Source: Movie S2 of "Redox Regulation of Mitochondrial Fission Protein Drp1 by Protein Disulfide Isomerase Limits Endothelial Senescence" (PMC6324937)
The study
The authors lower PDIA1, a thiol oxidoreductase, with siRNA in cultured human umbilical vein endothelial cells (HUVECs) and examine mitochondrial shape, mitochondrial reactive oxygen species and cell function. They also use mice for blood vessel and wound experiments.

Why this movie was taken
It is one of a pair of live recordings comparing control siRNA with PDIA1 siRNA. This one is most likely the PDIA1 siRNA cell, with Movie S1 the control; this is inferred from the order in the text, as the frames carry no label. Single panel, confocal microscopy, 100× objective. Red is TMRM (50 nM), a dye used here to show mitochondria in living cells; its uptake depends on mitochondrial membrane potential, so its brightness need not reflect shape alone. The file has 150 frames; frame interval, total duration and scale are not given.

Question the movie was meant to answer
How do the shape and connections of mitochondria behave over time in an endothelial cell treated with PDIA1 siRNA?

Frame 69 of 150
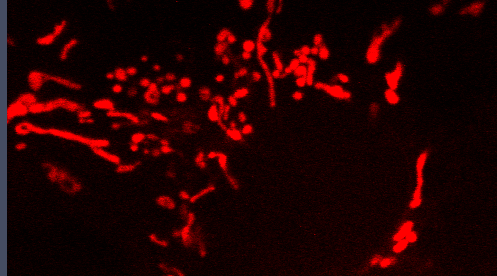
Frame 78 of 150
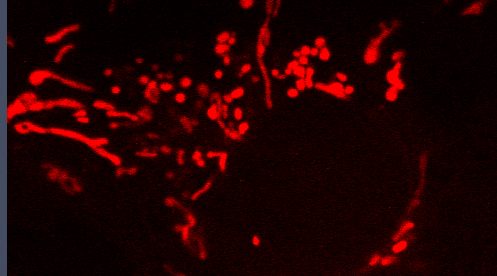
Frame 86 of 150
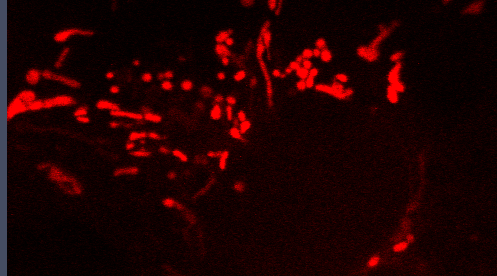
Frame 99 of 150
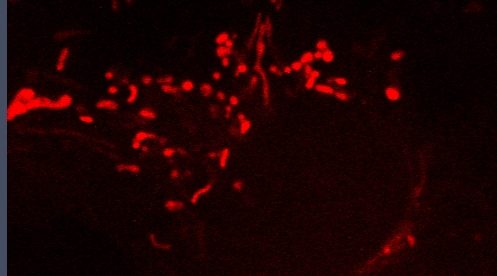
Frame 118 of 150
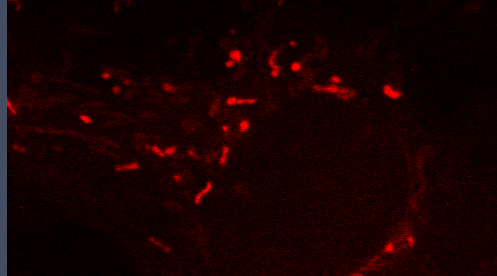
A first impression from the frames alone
The first mitochondrion to lose TMRM may be repolarized about 40 frames later, in the same place. Seen: the small rod is present through frame 73 and gone by frame 77, and the notes make it the first clear loss. A bright rod of similar length lies at nearly the same position in frames 118-124 and is gone again by frame 128. Inference: the same mitochondrion stayed dark for about 40 frames, recovered, then failed again. If so, early loss is not death of the organelle, and recovery can follow a much longer dark period than the brief flickers already noted. Main alternative: another rod slid in from beyond the field edge.

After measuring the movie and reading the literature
A dark mitochondrion regains its charge, then fails
In a cell losing its mitochondrial dye under the microscope, one small mitochondrion goes dark for about a minute and a half, stays visible as a faint ghost in the same place, lights up for about 16 seconds and goes dark again; a few others do something similar, including one in the control cell.

A mitochondrion holds TMRM because its inner membrane is charged. The first reader saw a small peripheral rod vanish near frame 75 and a similar rod appear at 118, and guessed one organelle had recovered. What could not be tested comes first: there is no potential-independent marker, no low-light recording and only one cell per condition, so identity is inferred from position and cause from literature.

The rod dims over frames 73-75 and is dark for 43 frames. It does not vanish: a faint body stays at that spot and exceeds matched empty windows in every frame tested. At 118 that body brightens where it lies, with the same extent as in the two frames before and the same width; nothing enters from the edge and the dark tubule beside it does not change. By 126 it is dim again. An arriving bright rod or a focus change is a poor explanation. Against strict identity, the ghost shifts about 5 pixels around frames 78-83 and lengthens, so another dark mitochondrion may have joined or replaced it.

It is neither the first loss nor unique. A survey of places dark for at least 15 frames and then bright finds this rod, a branched arc and a perinuclear pair as clear cases, two probable ones and some movement. Against that stand 66 patches that stayed dark to the end, so recovery after a long dark spell is a minority event. Patches are not organelles and this is not a rate.

The control matters. I first found no recovery there; a better survey finds one clear case, a curled tubule that fades in place at frames 55-56 and relights in place at 89-91. Long-dark recovery is therefore not specific to PDIA1 knockdown, although far more dye is lost in S2 than S1.

At 5 minutes for 150 frames, about 2 s each if even, the dark spell is about 86 s. The paper describes the movies only as fragmentation; Figure 3B stops at 180 s, before the return, and Methods say the recording caused no toxicity or pore opening. Figures S2 and S3 hold no TMRM time course.

Light-driven reversible depolarization with TMRM is known in myotubes, modelled from heart-cell data, seen as a 33 s event in H9c2 and on slower scales after ion irradiation. What remains is a longer example in endothelial cells, probably provoked by imaging light. A mitochondrion that disappears from a TMRM movie is not necessarily gone, which matters when disappearance is read as fragmentation.

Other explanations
1. Another bright rod slid in from the field edge: about 2%. It brightens in place on the ghost; edge strip stays dark.
2. Focus change: about 3%. Width constant, neighbours steady, rise over about 3 frames.
3. Bleaching or dye redistribution without potential change: about 2%. Bleaching cannot restore an isolated organelle to about 200 while neighbours stay dark.
4. A different dark mitochondrion moved onto the site, or merged with the first, and then recovered: about 15%. For: shift and lengthening at frames 78-101. It would still be recovery from darkness, with unknown duration.
5. Potential restored by fusion with a polarized neighbour: about 2%. No bright one touches it in this plane.
6. Frame repeat or display scaling: excluded by frame differences and by locality.
7. A PDIA1-specific behaviour: not supported; a control tubule does it too.

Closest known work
Nearest: PMC4244163 (opened, passages): light on TMRM causes reversible depolarization and repolarization in mouse myotubes, imaged every 2 s, reduced by cyclosporin A. Same dye and cycle; differs in cell type and it reports no irreversible depolarization.
PMC9146742 (opened, passages): models heart-cell photon-stress data, average event 14 s; permanent open state has zero exit probability, but its multi-pore version allows rare return. 
PMC8278022 (opened, passages): TMRE in H9c2, depolarized at 6 s, repolarized at 39 s.
PMC5404225 (opened, one passage): TMRE loss after ion microbeam, further repolarization and depolarization up to 600 s.
PMC3587568 (opened, passages): TMRM fluctuations in neurons. PMC3981180: abstract only.
Left as new: only the case itself, dark spells of about 33-43 frames ending in recovery in HUVECs. No HUVEC example was found in 9 searches of open papers.

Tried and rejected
Fixed-box mean minus the box below failed to separate ghost from background gradient (3.2-5.4 against null 1.7-2.2); the local-peak test does.
First rise detector missed the rod at 118 and gave 1 hit in S1; I had read that as no recovery in the control. The better survey finds the rod as a positive control and 4 S1 patches, of which 1 is clear on viewing; my earlier zero was wrong.
The S1 ghost peak test was useless because bright neighbours filled the window, so that ghost is judged by eye.
Survey hits (280,60) and (182,157) in S2 and the other S1 hits look like movement, focus or partial dimming. The rod at (240,127) near frame 118 was not counted; the body there was already bright.

